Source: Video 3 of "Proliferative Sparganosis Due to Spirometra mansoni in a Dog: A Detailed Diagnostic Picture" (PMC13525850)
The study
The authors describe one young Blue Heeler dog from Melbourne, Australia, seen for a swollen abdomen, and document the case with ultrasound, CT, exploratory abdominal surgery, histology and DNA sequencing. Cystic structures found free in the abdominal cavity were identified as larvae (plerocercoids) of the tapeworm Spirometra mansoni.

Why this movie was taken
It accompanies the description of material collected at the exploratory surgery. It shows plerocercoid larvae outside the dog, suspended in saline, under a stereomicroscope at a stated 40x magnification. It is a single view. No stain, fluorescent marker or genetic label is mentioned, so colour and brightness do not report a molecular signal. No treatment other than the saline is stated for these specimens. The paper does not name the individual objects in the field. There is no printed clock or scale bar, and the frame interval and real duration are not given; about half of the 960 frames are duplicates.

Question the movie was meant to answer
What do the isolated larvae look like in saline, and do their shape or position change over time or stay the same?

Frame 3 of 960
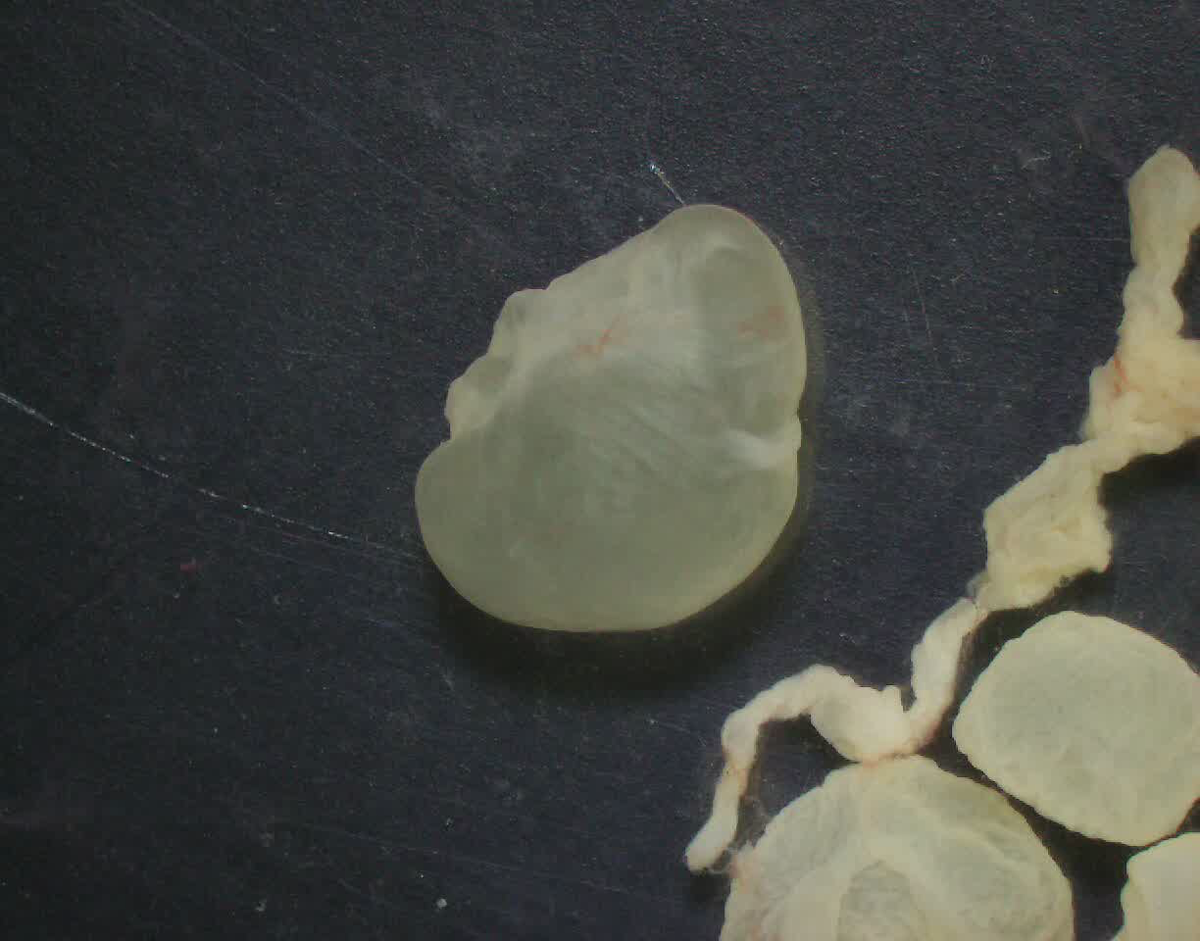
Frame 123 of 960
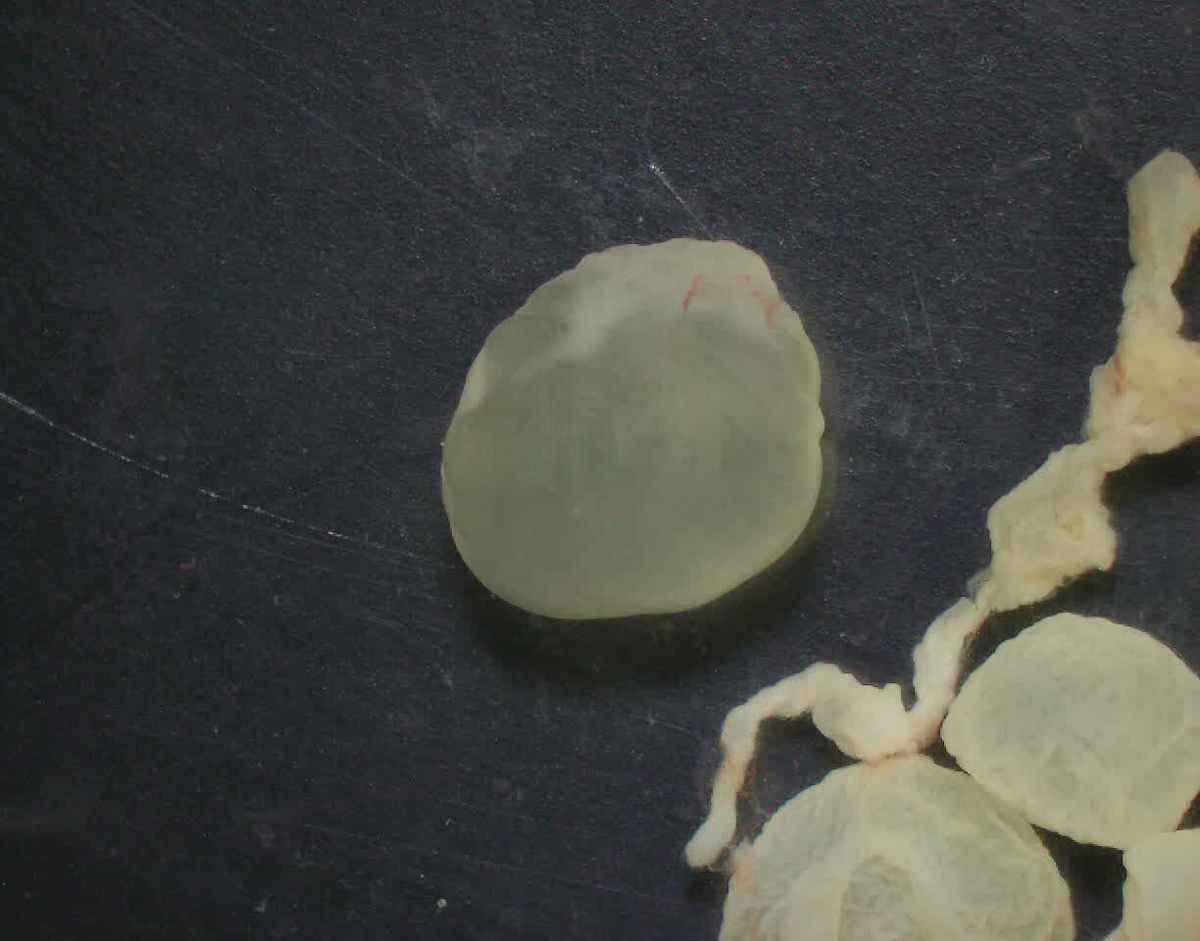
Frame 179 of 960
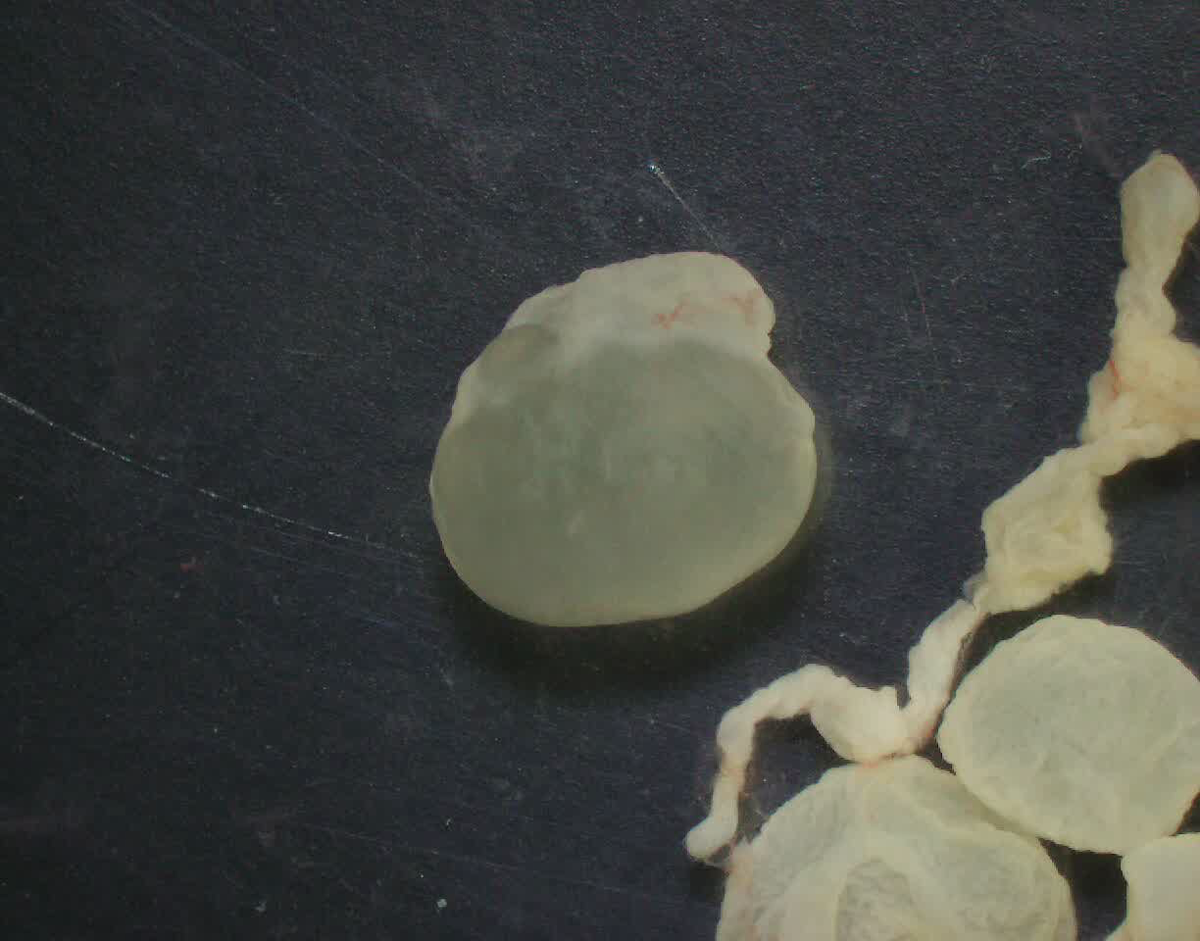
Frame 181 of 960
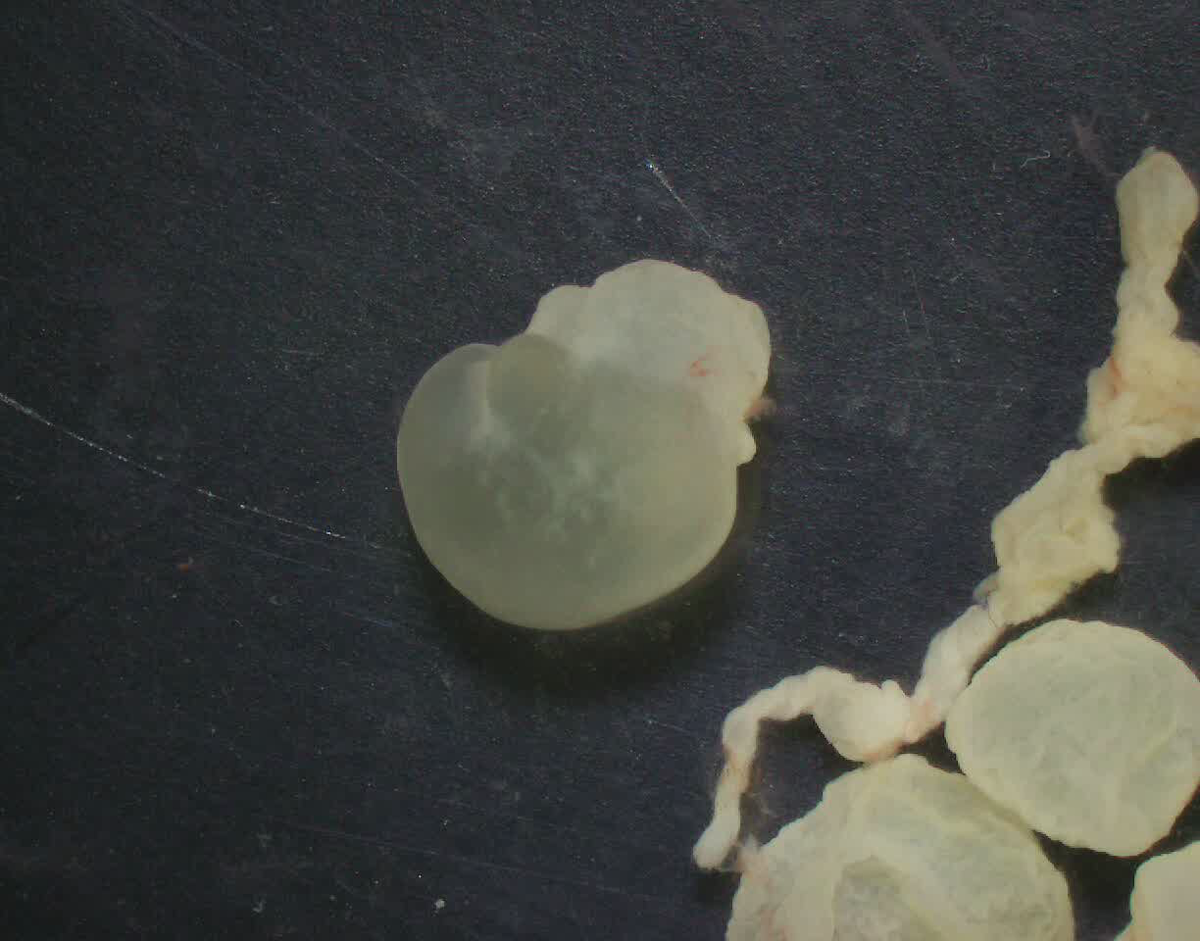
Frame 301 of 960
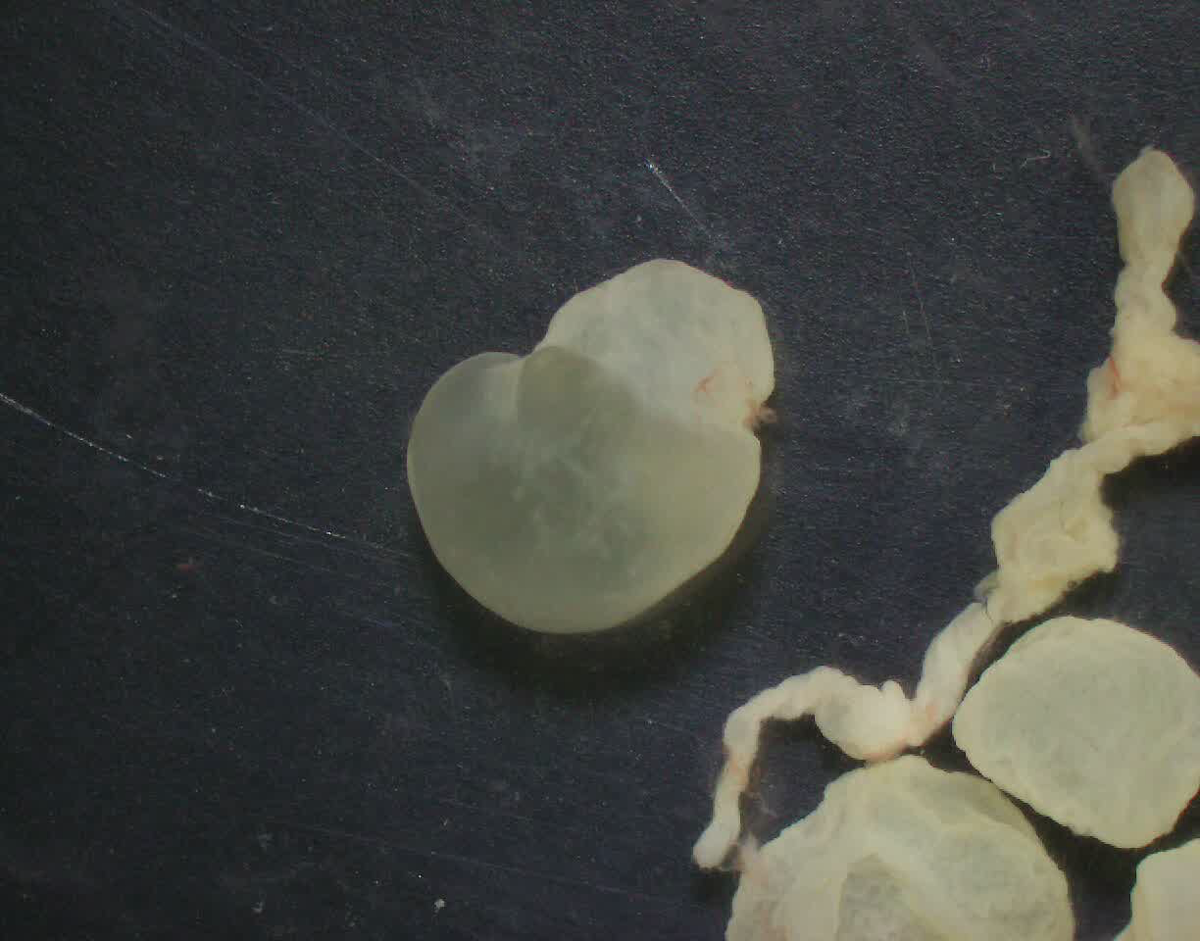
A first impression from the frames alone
One body deflates towards a compact, opaque form while its dish-mates keep their size. Seen: the sac goes from a large, smooth, mostly clear body to a small, folded, mostly opaque one. By the notes' measurement its visible area ends near 36% of the start and never substantially recovers. The steps get smaller late (about 54% at 493, 42% at 663, 36% at 959), and within the late clips the area is nearly steady, so the loss falls between clips. The neighbours in the same saline do not shrink visibly. Established: a hydrostatic body keeps nearly constant volume when its muscles contract, so ordinary contraction should trade width for length or depth. Inference: the sac probably lost fluid, by active expulsion, leakage or osmosis. A fluid-distended larva collapsing to a compact one would mean that the cyst-like form seen in the dog is a changeable state rather than a fixed body type. Rolling and unseen depth remain alternatives.

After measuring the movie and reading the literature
A tapeworm larva's clear sac shrinks away
In a dish of saline, one fluid-filled tapeworm larva from a dog shrank to about a third of its visible outline and went from mostly clear to mostly opaque and folded while its two measurable neighbours stayed within about 3% of their size; loss of fluid is the likeliest reason, but volume, exit point and cause were not measured.

What cannot be settled comes first. The movie has one whole larva, one viewpoint, no clock and no dye. Volume, outflow and muscle action are therefore untested, and no other movie of the paper follows an isolated larva.

What is seen is clear. The larva has a clear, rounded compartment and an opaque, folded one with faint red marks. Its outline falls to 35.5% of the start at five of five thresholds. Change of scale is under about 0.2%. Other visible tissue ends at 97.8%, and two neighbours stay within 3% in their visible width or height at the end, though both are cropped.

The first reader placed the loss between clips. That holds only after frame 663. Earlier the larva shrinks on camera, by 10 points of starting area in frames 3-179 and 12 in 319-491; 41% of the loss is inside clips. Handling in the gaps cannot explain that part, but could explain some of the rest.

The clear lobe drops from 94,000 to about 3,000 px, while the opaque part goes from 23,000 to a peak near 43,000 and then 34,000. The outline of the clear lobe is smoother than the opaque part in 60 of 60 sampled frames from 181 to 661, but in only 6 of 23 before that. From 181 on this suggests a bag still under tension, which favours contraction over a slack leak.

Was fluid lost? Rigid rolling is ruled out by axis lengths. Keeping the volume would need 2.8 times the depth: implausible if the body began round, possible if it began flat. The shadow ends shorter, 46 against 66 px, which argues against a taller body. Against this, shadow length hardly changes until 491 and its darkness rises in 493-613, and the control on the ribbon is only partial. No plume is seen. I put fluid loss at about 65%, with contraction by the worm involved at about 50%; leak and osmosis remain possible.

The source paper says that larvae were 'moving and contracting' and no more about this body. It reports solid and fluid-filled larvae in one biopsy and suspects rupture at surgery. Its figures could not be opened. The nearest other papers describe motile irregular spargana and two body forms in Sparganum proliferum, without filming one larva changing.

Contraction is ordinary and already in the caption. What is added is a measured, nearly complete loss of the clear compartment in a single larva. A timed film from two sides would show whether it is a real change of volume.

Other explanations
1. Constant-volume contraction, thickening towards the viewer: not excluded, about 25%. A starting body 105 px deep (0.3 of its short axis) would need 295 px at the end, a possible ball; one 174 px deep would need 492, 2.3 times the final short axis. Against: final shadow shorter. For: darker shadow at 493-613, shadow length flat to 491.
2. Rolling of an unchanged body: excluded if it is rigid and roughly ellipsoidal, since frame 3 shows axes of 472 and 349 px and no view could then have a long axis under 349; the end is 280. Turning does occur, as the red marks move. Under 3% as sole cause.
3. Passive leak or rupture: about 20%, within the fluid-loss reading. For: nearly one-way loss; the authors suspect cysts ruptured at surgery. Against: clear lobe smooth in 60 of 60 sampled frames from 181 to 661.
4. Osmotic loss: about 10%, within the fluid-loss reading. Tonicity of the dish saline is not stated. Against: two neighbours within 3%, but they are cropped, more opaque and may already be compact.
5. Handling in the unrecorded gaps: 59% of the loss is at cuts, so not excluded there; it does not explain declines of 10 and 12 points inside 3-179 and 319-491, during which no tool is in view in the frames inspected.
6. Zoom, exposure or segmentation: excluded.

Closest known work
Nearest: PMC13525850 (source, opened): same movie, 'moving and contracting'. Left as new: the measured fall to 35.5%, its confinement to the clear compartment, and the contrast with neighbours, in one larva.
PMC11031918 (opened by keyword): same species in a cat, 'motile, white, glandular, and irregularly shaped spargana'; no clear sac or shrinkage in the passage read.
PMC8166898 (opened by keyword): Sparganum proliferum 'medusa' and 'wasabi' forms, the first with more developed, filled cavities; a difference between worms, not a change filmed in one.
PMC13102741 (opened by keyword): Spirometra sp. 3 in a dog; larvae with solid bodies in cystic spaces; no filmed shape change in the passages read.
PMC8084795 (opened by keyword): Mesocestoides in dogs, free cystic and ribbon-like larvae together; no transition filmed.
PMC8016263 (opened by keyword): Taenia solium larvae with muscle fibres stained for actin; contraction not described in the passages read.
That muscular tapeworm larvae and bladders contract is general knowledge from memory; ten searches did not find a paper measuring it.

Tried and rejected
Camera shift, zoom, exposure and threshold rejected as causes. Rigid rolling rejected on axis lengths. First shadow measurement used a time-maximum background and was spoiled by strands (values near 12 px); its shadow area falls from 24,870 to 6,670 px, while the second method gives a rise in darkness mid-movie, so shadow area is not used. Two tries at a shadow control on the ribbon: the first failed, the second is only partial. Search for a fluid plume found none. Correlation tracking of neighbours was unreliable (high error), so outlines were used. Smoothness of the clear lobe fails as a sign of tension in the first clip (6 of 23).

